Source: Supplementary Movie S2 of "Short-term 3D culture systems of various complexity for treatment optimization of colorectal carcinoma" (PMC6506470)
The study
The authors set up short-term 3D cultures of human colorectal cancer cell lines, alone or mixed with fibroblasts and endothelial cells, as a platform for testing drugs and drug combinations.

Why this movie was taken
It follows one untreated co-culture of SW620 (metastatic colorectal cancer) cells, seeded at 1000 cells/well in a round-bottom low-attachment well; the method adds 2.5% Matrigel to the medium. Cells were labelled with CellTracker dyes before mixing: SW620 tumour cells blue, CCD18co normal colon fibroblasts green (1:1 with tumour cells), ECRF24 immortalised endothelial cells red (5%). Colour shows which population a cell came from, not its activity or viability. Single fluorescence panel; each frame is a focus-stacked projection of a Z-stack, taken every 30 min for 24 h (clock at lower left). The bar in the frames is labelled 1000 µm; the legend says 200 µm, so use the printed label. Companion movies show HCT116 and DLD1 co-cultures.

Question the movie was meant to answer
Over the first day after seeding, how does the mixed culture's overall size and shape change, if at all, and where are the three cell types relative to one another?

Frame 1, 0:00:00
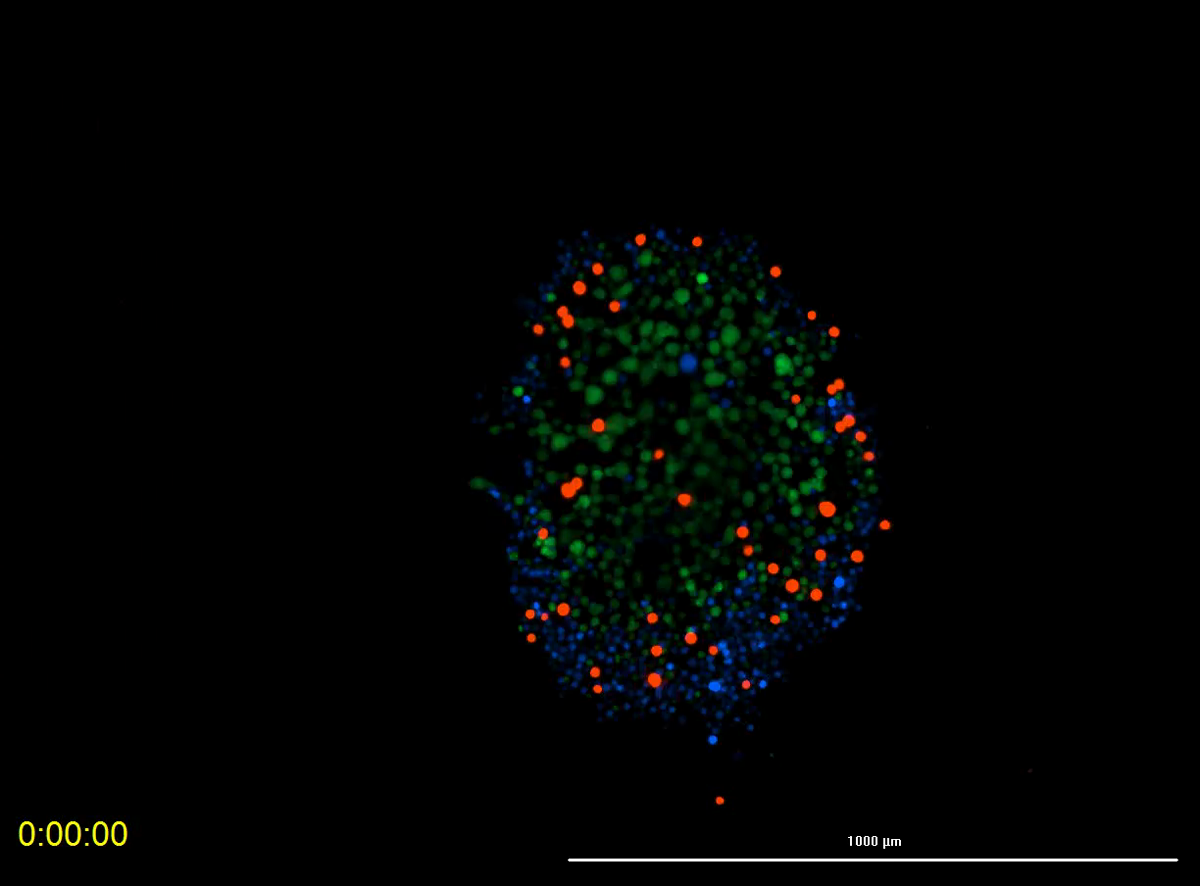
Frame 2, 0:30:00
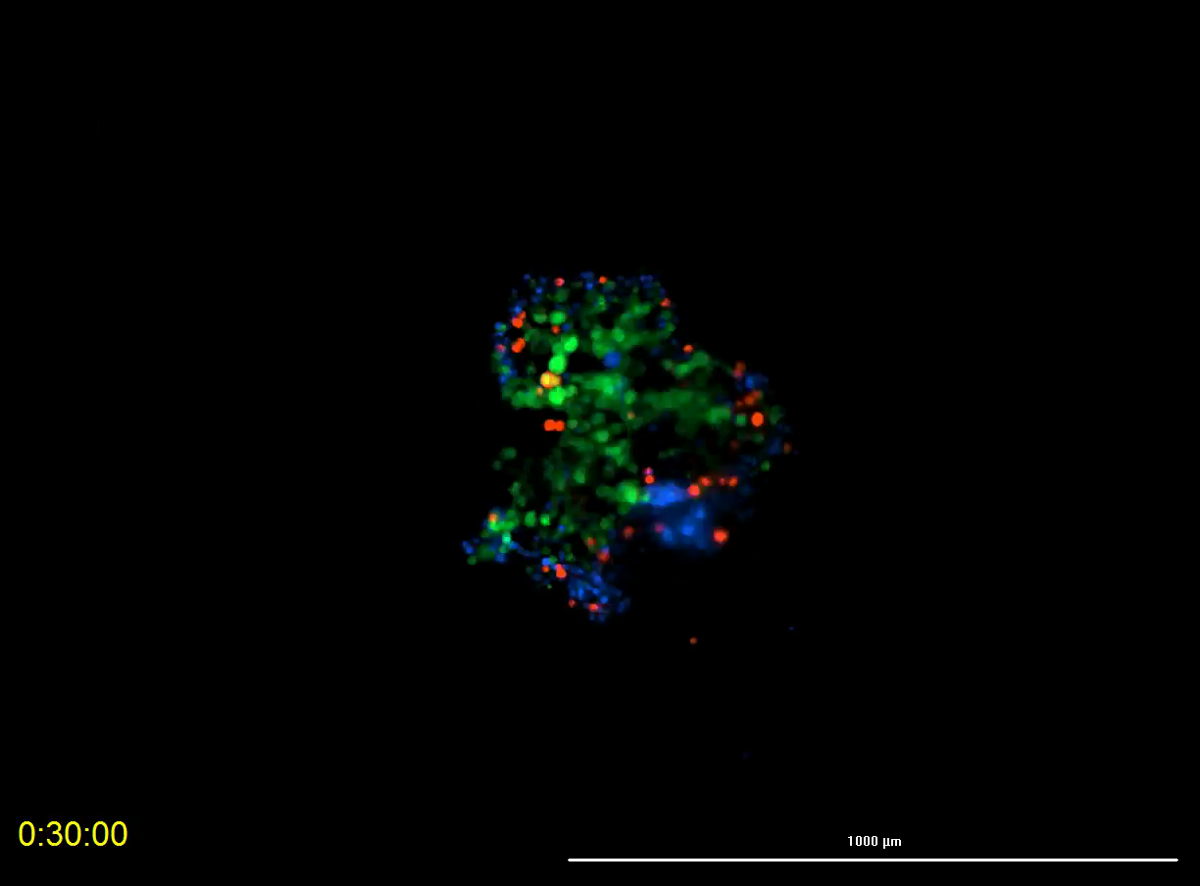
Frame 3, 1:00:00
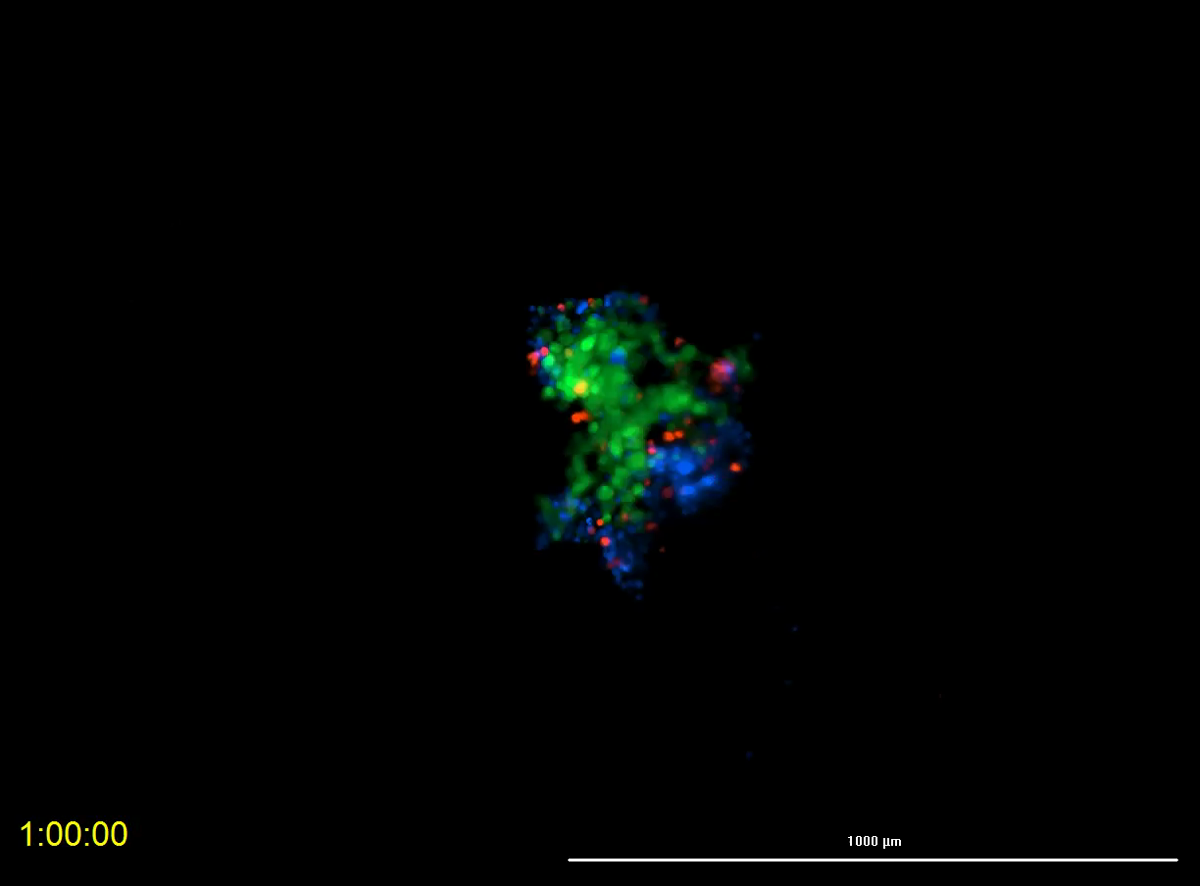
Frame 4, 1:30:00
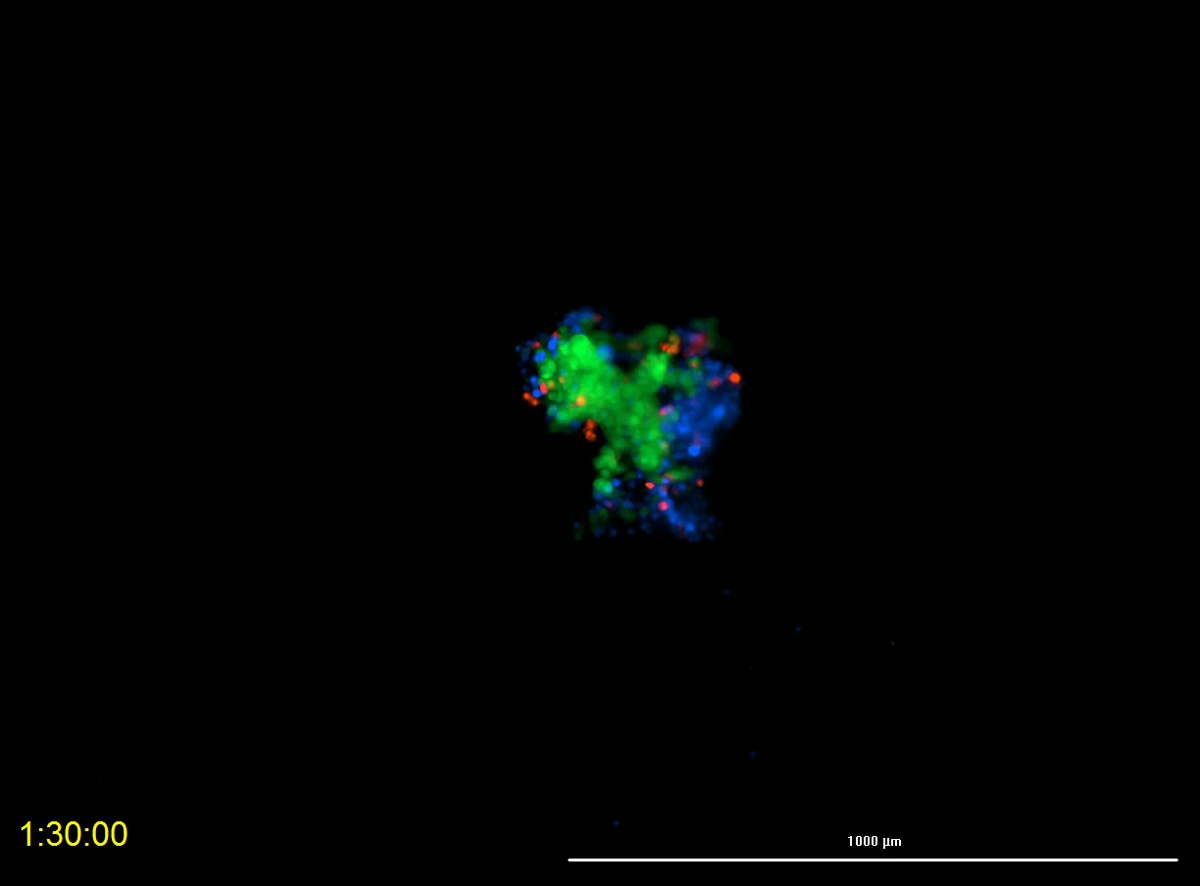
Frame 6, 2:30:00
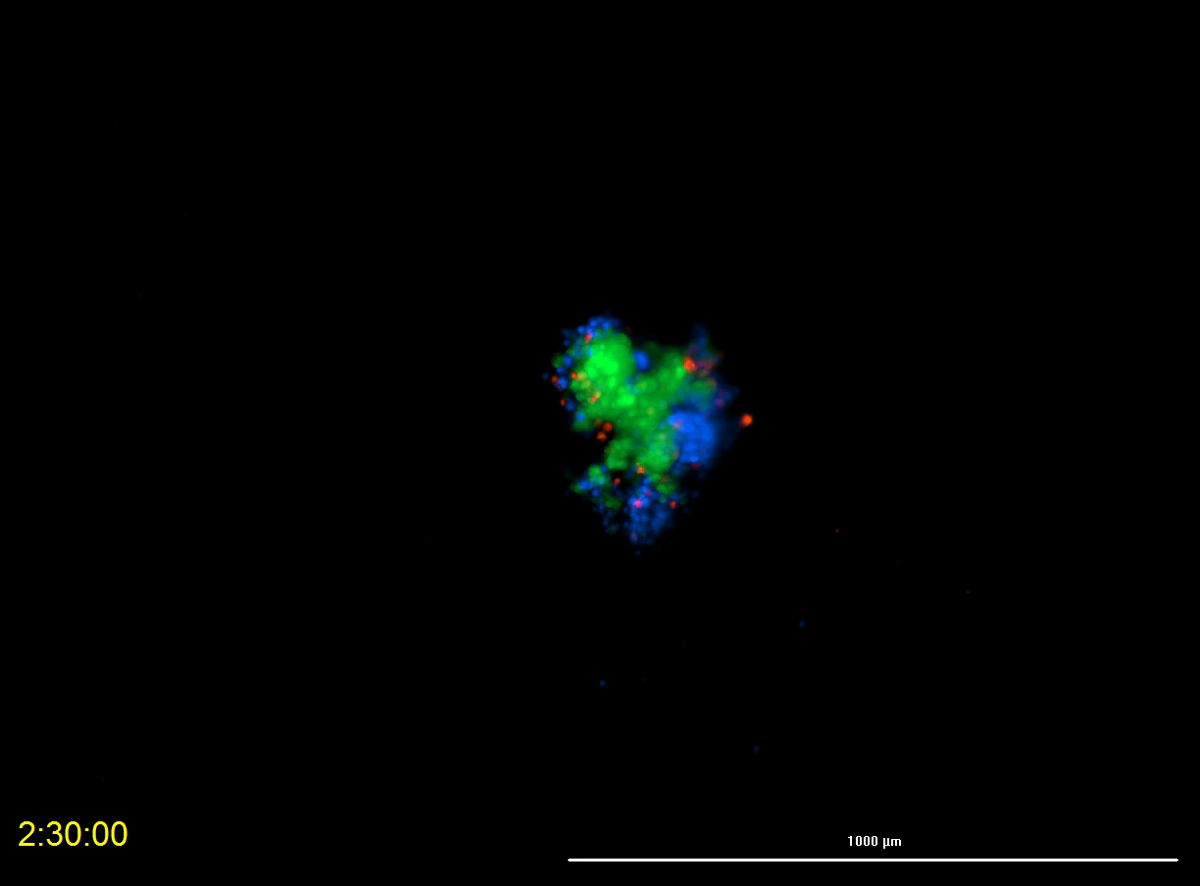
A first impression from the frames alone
Most compaction is over in 90 minutes, possibly faster than cell crawling and spreading alone would allow. Frames: the loose oval of about 0.65 by 0.8 mm becomes a lobed network by 0:30 and a mass of about 0.37 by 0.38 mm by 1:30. The edges move in by the order of 100 µm in the first half hour. Most cells are still rounded at 0:00, so they have had little time to form mature contacts. The HCT116 and DLD1 wells also lose about 65-75% of their area by 1:30 (earlier notes). Established knowledge: fibroblast compaction of aggregates or gels usually takes hours. Inference: part of the pull may come from the dilute Matrigel itself, gelling and collapsing as it warms, with cells trapped as passengers. Alternatives are very rapid fibroblast traction through Matrigel, settling toward the well floor, or plate movement between the first frames.

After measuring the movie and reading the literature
Mixed tumour culture collapses within its first 90 minutes
In 3 of 3 filmed wells a loose patch of cancer cells, fibroblasts and blood-vessel cells shrank to about a quarter to a third of its footprint in 90 minutes; the patch also shifted sideways as it shrank, and what pulled it together was not tested.

What is untested comes first: no movie lacks fibroblasts, Matrigel or live cells, so these films cannot say what pulls the culture together.

What is seen is clear. In 3 of 3 wells, one per tumour line, the loose patch keeps only 24-36% of its starting footprint after 90 minutes. The SW620 well falls from 0.390 to 0.092 mm2, then slowly to 0.038. "Most compaction is over" holds for footprint (71-85% of the eventual loss) and covered area (60-71%), but on a log scale HCT116 has done only 46%, and every well shrinks a further 2.4- to 3.3-fold. Early loss includes gap closing: 39% of the SW620 outline is lit at first, 90% at 90 minutes.

The argument that this is too fast for crawling overlooks the curved, low-attachment floor. In 3 of 3 wells the cloud's centre shifts 110-145 µm in the first half hour and less later. Fixed marks moved about 10 µm in HCT116, one speck about 13 µm in SW620, and DLD1 debris looks unmoved. Part of the edge moves outward in the first step. Sliding toward the well bottom is my inference; a rough estimate with assumed values gives enough speed. Uneven piling of cells could also move a pixel centroid, and HCT116 still moves 51 µm in its second step, so this is not proof.

Settling alone is insufficient. By 30 minutes all three wells show cords and holes, and the paper's Matrigel-free SW620 wells are still perforated at day 1, while SW620 with Matrigel is compact by then, at a different density.

Passive matrix collapse is neither shown nor excluded. For it: two isolated objects moved inward without visible contact, and red cells fit a uniform map better than all scrambled controls in 6 of 9 intervals, though coarsely. Against it: 2 of 2 specks stayed put while the cells withdrew, possibly stuck to plastic. Fibroblasts shrank most in only 1 of 3 wells, which does not exclude them as the motor.

The paper says cells formed spheroids directly after seeding; I found no hourly curve in the text and figures read. The nearest study describes aggregation then compaction over 12-30 h in mammary lines. What remains is a faster, mixed-cell case of a known process, from three wells.

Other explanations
(1) Passive collapse of dilute Matrigel carrying cells as the main cause (first reader's idea): about 10-15%. For: SW620 alone compacts by day 1 with Matrigel and not without, though at 1000 v 3000 cells/well and by day 1, not 90 min; 2 isolated objects moved inward; and the affine (uniform map) test on red cells gave residuals below every scrambled control in 6 of 9 intervals, including the first interval in 3 of 3 wells. My first version understated that result. It is modest: residuals are 23-40 µm, only 50-60% of matches are unique, there were 5-8 controls each, and sliding or a coupled sheet also predicts a partly uniform map. Against: 2 of 2 followed SW620 specks stayed put while the mass withdrew; one, 38 µm from the cloud at 0:00, was 306 µm away at 0:30. Both may be stuck to plastic. The introduction says low BM does not gel or thicken the medium, a statement, not a measurement here.
(2) Cell-driven traction as the sole cause: about 25%. For: cords, holes, later rounding. Limiting: at 0:30 green shrank most in 1 of 3 wells (SW620 0.66 v red 0.71, blue 0.72) and not in HCT116 (0.86 v 0.83, 0.85) or DLD1 (0.79 v 0.77, 0.81). A coupled sheet pulled by fibroblasts could shrink evenly, so this does not exclude them.
(3) Plate movement, display or focus: under 5%; numerically excluded in 1 of 3 wells, supported by one speck in SW620 and by eye in DLD1.

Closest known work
Nearest: PMC6361217 (opened): projected area of spheroids over time, split into aggregation, compaction and growth; aggregation 12-29.5 h in three mammary lines and actin-dependent. Same fast-then-slow shrinkage; slower, single cell types. Left as new: only the speed (footprint to 24-36% by 90 min) in three mixed cultures with dilute Matrigel, and the early cloud shift. PMC7787963 (opened): fibroblasts compact within 24 h in U-bottom wells; area normalised to 1 h after plating, so much of this window is skipped. PMC11508842 (opened): endothelial cells settle at the U-bottom centre but form solid spheroids only with soluble collagen I; same settling-plus-matrix logic, over days. PMC5773514 (opened): HCT116, DLD-1 and SW620 in U-bottom wells; non-adhesive sublines remain a loose patch, so adhesion is needed; 72 h. PMC13768457 (opened): formed breast spheroids pull matrix landmarks inward, mean 47 µm/h without added invasion matrix; slower. PMC6308197: search entry only, not opened.

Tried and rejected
Plate drift: rejected by numbers in HCT116, by one speck in SW620, by eye in DLD1. Bleaching or threshold as cause: green and blue nearly hold in SW620, but covered area is threshold-dependent and red fell 70%. Fibroblasts shrinking first: 1 of 3 wells only. Affine test: 6 of 9 intervals below all controls, too coarse to separate causes. Outlier tracking: several HCT116 'objects' were the rim of the fixed blue disc and were discarded; an isolated HCT116 red cell 231 µm out at 0:00 was not identified at 0:30, fate unknown. Legend scale of 200 µm not used; printed bar kept.

